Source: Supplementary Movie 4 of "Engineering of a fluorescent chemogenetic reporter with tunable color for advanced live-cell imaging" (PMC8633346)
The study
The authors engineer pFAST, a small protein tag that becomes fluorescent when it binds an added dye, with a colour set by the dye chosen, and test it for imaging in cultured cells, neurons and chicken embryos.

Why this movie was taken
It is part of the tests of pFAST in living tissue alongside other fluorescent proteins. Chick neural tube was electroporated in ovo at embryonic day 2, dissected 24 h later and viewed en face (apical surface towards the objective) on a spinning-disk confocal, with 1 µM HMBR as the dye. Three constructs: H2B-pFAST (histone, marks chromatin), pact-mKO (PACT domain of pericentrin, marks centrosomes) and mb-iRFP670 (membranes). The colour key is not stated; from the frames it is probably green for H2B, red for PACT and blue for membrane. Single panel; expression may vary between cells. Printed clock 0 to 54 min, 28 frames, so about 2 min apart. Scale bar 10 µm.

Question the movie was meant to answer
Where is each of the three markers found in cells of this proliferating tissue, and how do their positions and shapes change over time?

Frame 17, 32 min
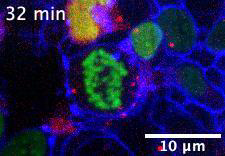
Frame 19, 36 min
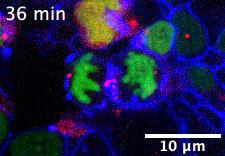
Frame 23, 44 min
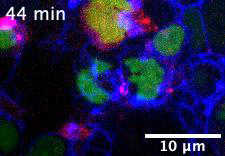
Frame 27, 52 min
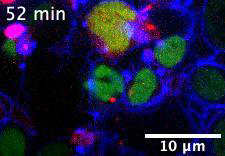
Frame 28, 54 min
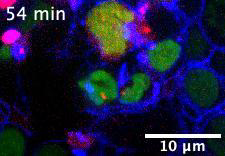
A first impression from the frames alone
Extra PACT specks gather with membrane in the midzone and end as one spot beside each nucleus. Seen: a PACT speck lies among the trailing chromosome arms at 34 min. A cluster overlaps midzone membrane from 36 min, while spots still mark both distal poles through 38 min. The cluster changes from about three to two spots, and from 46-54 min one spot sits by or over each nucleus. The spots overlap membrane in the midzone but are largely free of it beside the nuclei. Possible small PACT-channel specks at the plate end at 24-26 min suggest some material predates anaphase. Inference: one option is extra-centrosomal PACT material sorted one per daughter through the bridge. Another is that true centrosomes migrate unseen and replace the specks. The even final number is striking but may be chance.

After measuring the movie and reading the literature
Extra centrosome-marker dots between two separating daughter cells
In one dividing cell of chick neural tube, extra dots of a centrosome marker appear between the separating daughters while the real centrosomes are still at the far ends, and whether those dots or the real centrosomes become the single dot later seen beside each nucleus cannot be told from this movie.

The test that would decide what happens to the extra dots, following converted pole spots, cannot be run on this movie. Their fate is therefore open, and the cluster itself is seen in 1 of 3 divisions measured.

What is seen is solid. As the second cell divides, each pole carries a PACT spot. At 34 min another speck lies among trailing chromosome arms, and at 36 min a bright focus and a chain of weaker ones fill the gap between the daughters. Both poles are still marked at 36 and 38 min, about 6 um from the mid-plane, and the right one at 40 min. So, in these three frames, the foci are extra signal. Three become two, and from 50 min one lies at or over each nucleus. The midzone foci sit on bright membrane; the later ones mostly do not.

The cluster is not a regular part of division here. In the first division of the same movie the midzone is empty until that cell's own pole spot arrives, and in Movie 3 one speck appears in one of seven frames. Rim specks beforehand, strongly expressing neighbours and a chain along the furrow suggest reporter or debris swept in, but no speck was followed from the rim, and the brightest speck at 34 min is not there.

Do the late spots come from the cluster or from the poles? All three control centrosomes move inwards relative to their nucleus, but only one of three is seen to reach the sister-facing side. Inward centriole movement is established in cultured cells (PMC2893098), and bridge-directed movement is the main result of PMC8933627, also with a PACT marker. This makes returning centrosomes an ordinary candidate for at least one late spot. Against it, no clear spot crosses a nucleus at 42-46 min, the right pole would have to travel faster than the control, and the pair links smoothly from 46 min, so any exchange must have happened at 40-46 min. Against sorting, the true centrosomes would then both be missing at the end. A slice change in the 1-um stacks could hide either event. I put returning centrosomes a little under even and sorting at about one in four.

The paper prints the key frames in Fig. 5j without comment and calls localization correct; no supplement opened discusses the dots. What remains is a caution from one cell: a PACT dot in electroporated tissue need not be a pole centrosome.

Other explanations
- Extra foci sorted one per daughter (1 of 1 cell fits). For: two foci from 40 to 54 min, smooth linking from 46 min, left focus bright throughout (red 187-242), no crossing pole spot. Against: it leaves both true centrosomes unseen from 46 min; no cluster in 2 of 3 divisions, so no second case. About 25%.
- One late spot a retained focus, the other a centrosome: part of (c). The dim right spot (red 103-136) fits both the right pole (100-178) and the dim midzone focus (149).
- Focus or slice change showing neighbours' apical centrosomes in the gap. For: 1-um stacks, display as slice or projection not stated in text read, onset within 2 min (thresholded red 628 to 8,854), late nuclear outlines shrink. Against: poles stay in view at 36-38 min. About 15%.
- PACT recruitment to the midbody. Against: several mobile foci; absent from 2 other divisions. About 10%.
- Noise or bleed-through. Noise excluded by z 10-35. Bleed from blue not supported: only 8-29% of bright-blue midzone pixels exceed red 120, median red there 34-62.
Origin and fate are separate questions, so these do not add to 100%.

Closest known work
- PMC8933627, nearest (passages read): centrosomes move towards the cytokinetic bridge before abscission in zebrafish embryos and HeLa cells, the latter also marked with DsRed-PACT. Same: inward centrosome movement after anaphase with a PACT marker. Left as new: a cluster of extra PACT foci in the midzone while poles are occupied, in one cell.
- PMC2893098 (passages read): centrioles migrate along the nuclear envelope in 44-75% of imaged cells, usually towards the bridge; reaching the bridge itself was only occasional. Same: direction and path. Differs: centrin, cultured cells.
- PMC5653239 (passages read): PACT-TagRFP marks apical centrosomes in chick neural tube; concerns delamination, not telophase.
- PMC2809749, PMC3716640 (search abstracts only): other centrosomal proteins at the midbody.

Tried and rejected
- Noise: rejected by contrast. Blue-to-red bleed: not supported.
- Midzone foci being the poles: rejected for 36-40 min only.
- General PACT midbody signal: not found in 2 other divisions, whose poles are readily detected.
- My first statement that control centrosomes in general turn to face the sister: withdrawn. It holds for 1 of 3; the Movie 3 pair moves inwards but is not seen to cross.
- My first statement that blue is near saturation: narrowed, only 2-10% of midzone pixels reach 250.
- Replacement versus sorting by brightness or by linking: not decided.
- Spots near y = 135 in a check are the scale bar and were ignored. Movie 3 distances in a check are overstated by about 5%.

